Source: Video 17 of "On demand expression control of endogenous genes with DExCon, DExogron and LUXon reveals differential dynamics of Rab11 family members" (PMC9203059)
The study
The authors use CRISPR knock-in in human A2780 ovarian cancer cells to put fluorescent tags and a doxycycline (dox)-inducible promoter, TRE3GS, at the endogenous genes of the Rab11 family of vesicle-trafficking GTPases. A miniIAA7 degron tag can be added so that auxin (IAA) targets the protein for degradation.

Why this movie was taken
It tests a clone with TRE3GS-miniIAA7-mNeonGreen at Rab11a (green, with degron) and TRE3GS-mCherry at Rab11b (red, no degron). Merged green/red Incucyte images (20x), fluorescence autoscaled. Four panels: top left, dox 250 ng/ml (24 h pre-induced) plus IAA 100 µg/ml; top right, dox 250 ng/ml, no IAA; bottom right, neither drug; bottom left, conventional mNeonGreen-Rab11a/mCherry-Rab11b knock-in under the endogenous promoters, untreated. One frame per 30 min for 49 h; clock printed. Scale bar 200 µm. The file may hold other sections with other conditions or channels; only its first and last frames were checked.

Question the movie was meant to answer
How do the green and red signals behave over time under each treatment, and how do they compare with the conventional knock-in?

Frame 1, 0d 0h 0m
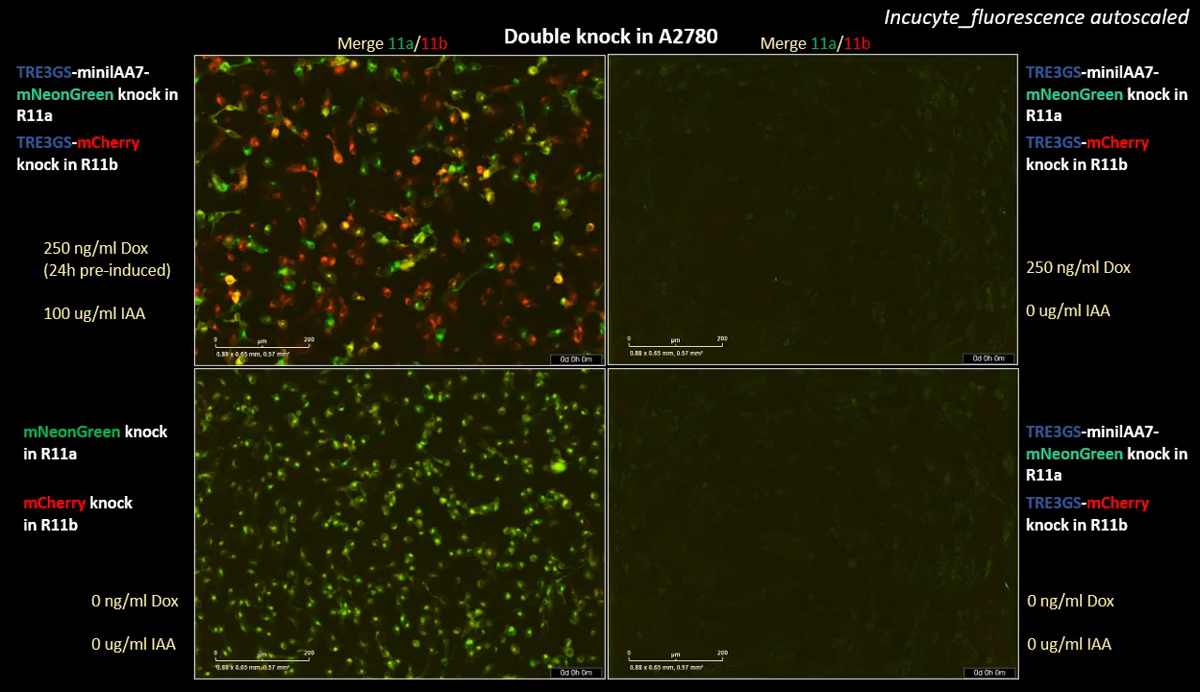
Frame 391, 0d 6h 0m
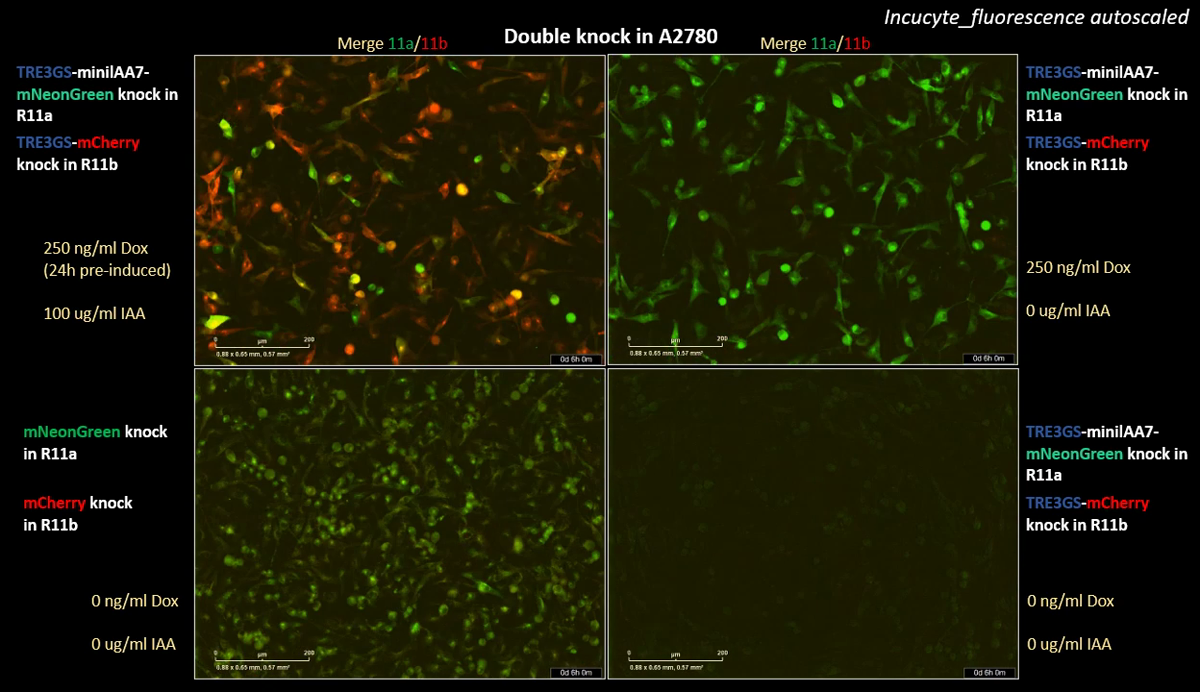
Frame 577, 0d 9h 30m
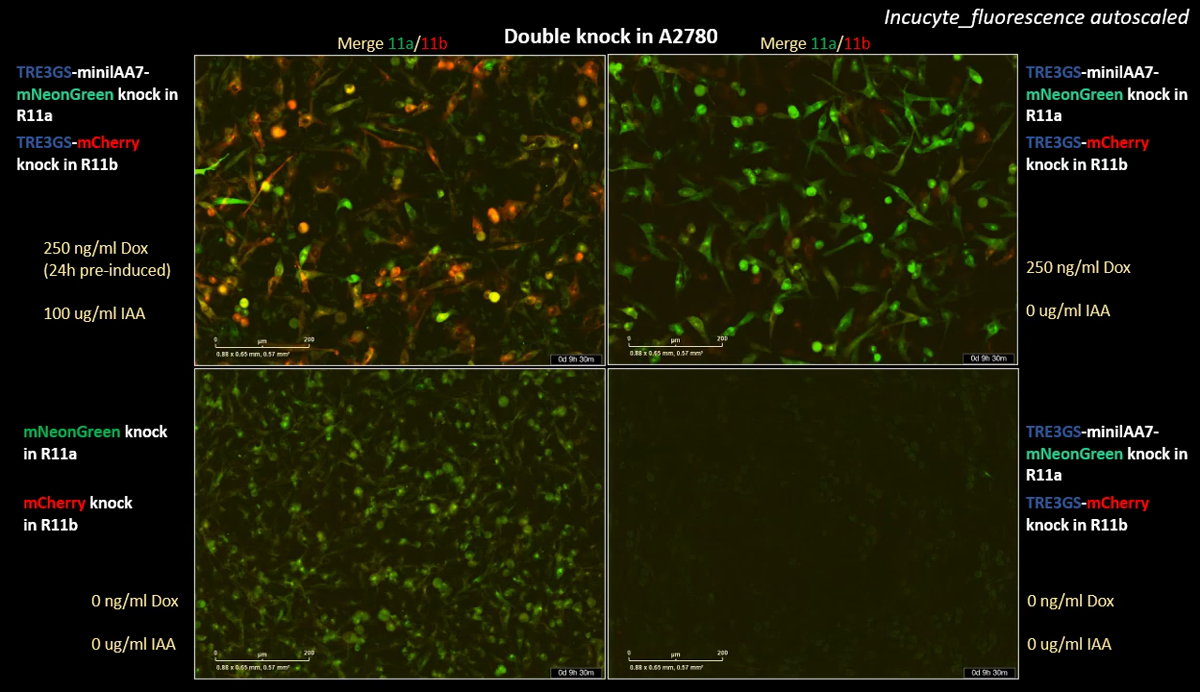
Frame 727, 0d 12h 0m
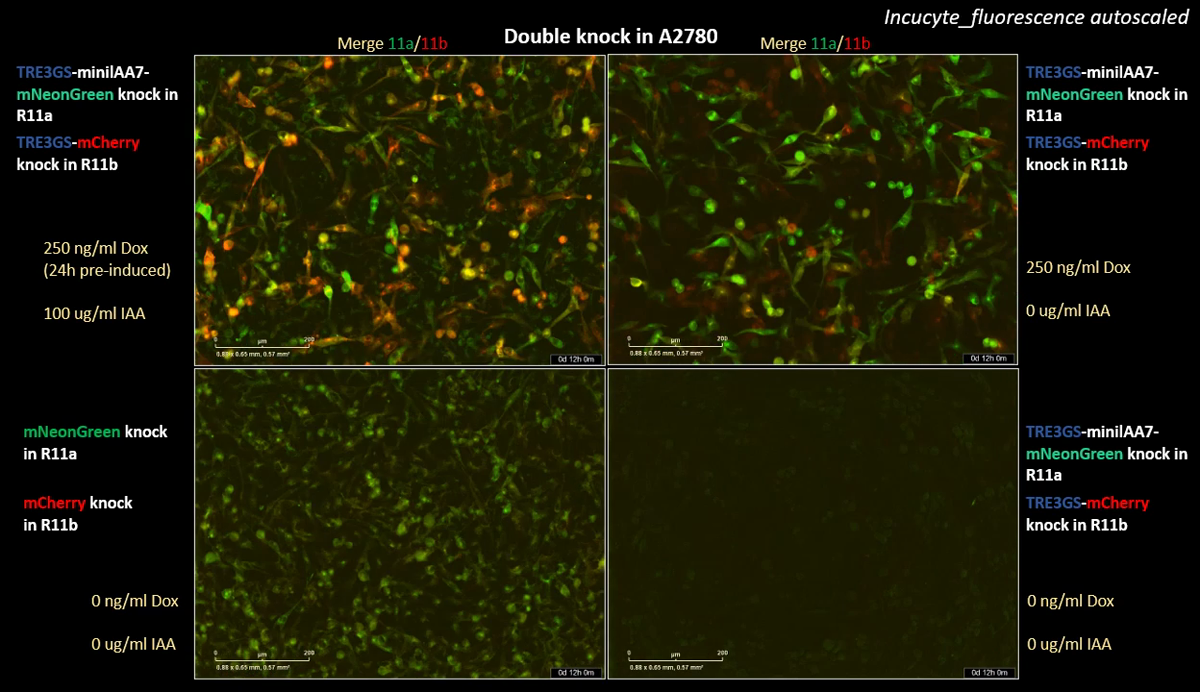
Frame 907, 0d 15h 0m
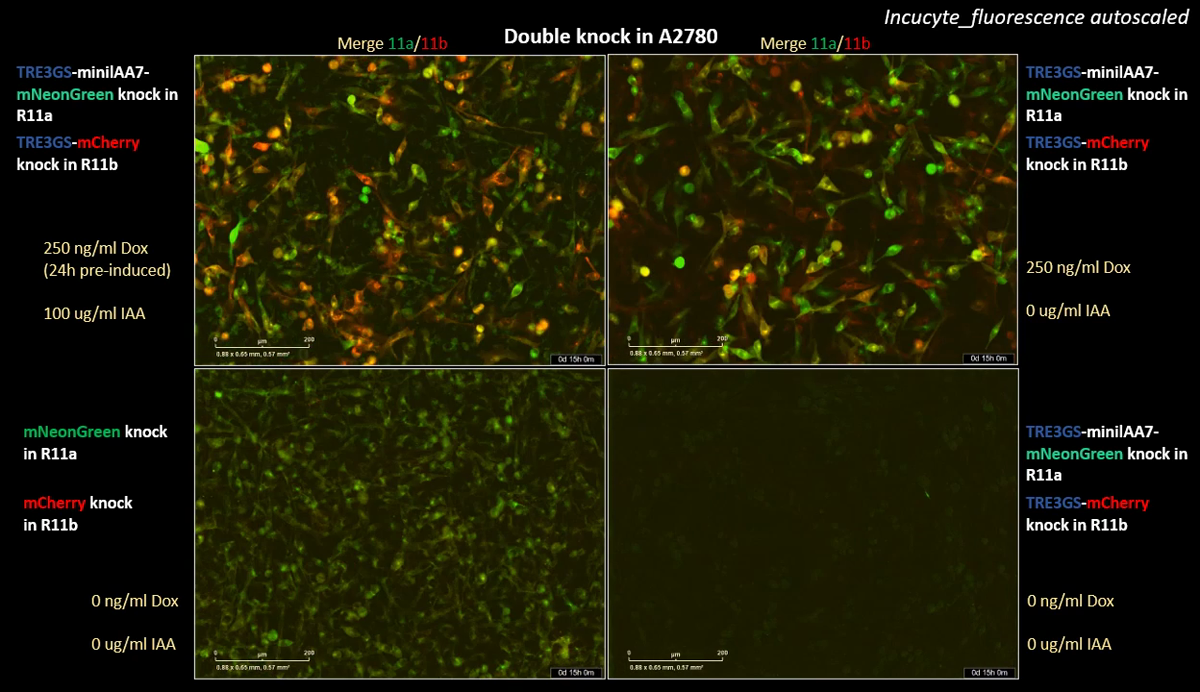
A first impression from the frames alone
Lasting cell-to-cell imbalance between Rab11a and Rab11b in a nominally single clone with the same promoter at both loci. Frames show Rab11a-rich, Rab11b-rich and double-positive cells side by side at 0 h in the pre-induced well and from the first appearance of mCherry to 49 h in the dox-only well. Conventional knock-in cells look much more even. Both loci share TRE3GS and should see the same transactivator and dox in a given cell, so a shared-input model predicts correlated levels. The poor correlation suggests locus-specific control, such as independent bursting, promoter silencing in cis, or different edited-allele copy numbers in a mixed or aneuploid population. Which one applies is inference.

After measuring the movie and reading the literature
Two dox-switched genes respond unevenly in single cells
In wells where the same drug-inducible promoter drives a green and a red Rab11 protein, the two levels are poorly matched from cell to cell, but why is untested, the effect is shared by two sister lines, and one of the two wells offered as evidence is footage that also appears in another movie under a different cell-line label.

The cause cannot be tested from these movies: there is no RNA, genotype or lineage data, and the display is autoscaled. What is visible is a mismatch in protein level.

In the pre-induced well at 0 h, about 46 of 201 segmented objects are red-only (Rab11b) and 16 green-only (Rab11a). In the dox-only panel at 12 h the figures are about 33 and 22 of 223. The log2 red/green spread is 2.0 and 1.8, against 0.4-0.5 in conventional knock-in cells of the same movie, where single-colour objects round to zero. The spread is the robust measure. Correlation coefficients move with the segmentation threshold, even in the conventional cells, and the apparent anticorrelation is mostly a selection effect.

'Lasting' is only partly right. In the dox-only panel single-colour objects fall to about 12 of 321 by 49 h and the spread to 1.2. But this narrowing is not general: Video 13 right and Video 15 keep a spread near 1.4-1.5 and about 6% red-only objects to 49 h. Tracking supports colour memory over hours, not days, and conventional cells show some too.

The dox-only panel has a provenance problem. It is the same footage as the left panel of Video 13 (correlation 0.97-0.98 at three times), although Video 13 labels the line as lacking the degron. I cannot tell which label is right. So only the pre-induced well is unshared evidence on the named clone.

The effect repeats in 3 of 3 independent wells in two other movies, including a line with both colours on Rab11b. It therefore does not require a difference between the Rab11a and Rab11b loci. The best reading, about even odds, is that each promoter copy responds largely on its own, with late-appearing, long-lived mCherry adding to the contrast. Mixed edited alleles remain a serious rival, especially given the persistent red-only objects and the paper's reliance on sorted pools. Transactivator variation contributes but alone would align the colours.

The paper displays the effect without discussing it in passages I read: broad single-colour FACS for this clone and a two-colour FACS with low-green and low-red arms for the Rab11b/Rab11b line. Main Fig 6 and its supplements 1-2 were not opened. Intrinsic, site-dependent expression noise in mammalian reporters is established (PMC4461400). I rate this a real but ordinary new case of a known kind, useful mainly as a caution to users of these lines and about the reused panel.

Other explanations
1. Mixed or aneuploid population with different edited alleles, 25%. For: persistent 5-6% red-only in Video 13 right and Video 15; the paper favours sorted pools over genotyped clones. Against: the Video 17 line is stated to be a single clone; the 2x-sorted Rab11b/Rab11b line is mostly double positive at 48 h by FACS. Deciding test (sorting, re-subcloning, genotyping) cannot be run here.
2. Shared response plus different reporter kinetics, 15% as main cause, sure contributor. For: slow mCherry appearance, high mCherry stability (Fig 5H-I). Against: bright red-only objects at 12 h.
3. Transactivator variation, 5% as main cause. For: R=0.43 with mNeonGreen-Rab25; dox dose mainly changes the number of responding cells. Against: alone it predicts positive green/red correlation, not seen in the induced wells.
4. Display artefact, 5%. Linear scaling does not alter rank; crosstalk and compression should raise, not lower, correlation; but fixed-exposure data were not available, and conventional cells are dimmer, so they are not a brightness-matched control.
5. IAA depleting green in some cells of the pre-induced well: possible there only, not separately tested.

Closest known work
Nearest opened: PMC9203059 itself; Fig 5-supplement 1F already plots two-colour spread in the Rab11b/Rab11b line. Left as new: quantifying the spread over time in the Rab11a/Rab11b lines against conventional cells.
PMC4461400 (opened, passages): HIV-promoter reporter clones; noise attributed to intrinsic promoter switching that depends on integration-site chromatin; cites Raj et al. 2006 for two-colour mammalian evidence of intrinsic noise. Same kind of explanation; differs in promoter and in not using TRE3GS at endogenous genes.
Abstracts only, not opened: PMC13651875 (two HIV copies in one cell uncorrelated at baseline); PMC10494183 (non-uniform Tet-On activation and rtTA expression); PMC1888723 (silencing of inactive Ptet in neurons).
PMC1563489 (Raj 2006, recalled from memory): not in the open collection, a lead only.

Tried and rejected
Anticorrelation or compensation between isoforms: tracks the segmentation threshold and a null simulation reproduces much of it. General convergence to double expression: withdrawn, since only Video 17 top right (same footage as Video 13 left) clearly narrows after 20 h. Heritable colour states: not shown; only 66 links at 8 h, and neighbour similarity of the ratio in the Video 17 dox-only panel (0.10-0.25) is within the conventional range (0.08-0.45), though the late IAA well reaches 0.45. Rab11a-versus-Rab11b-specific control: not required. First segmentation script returned nothing and was rewritten.

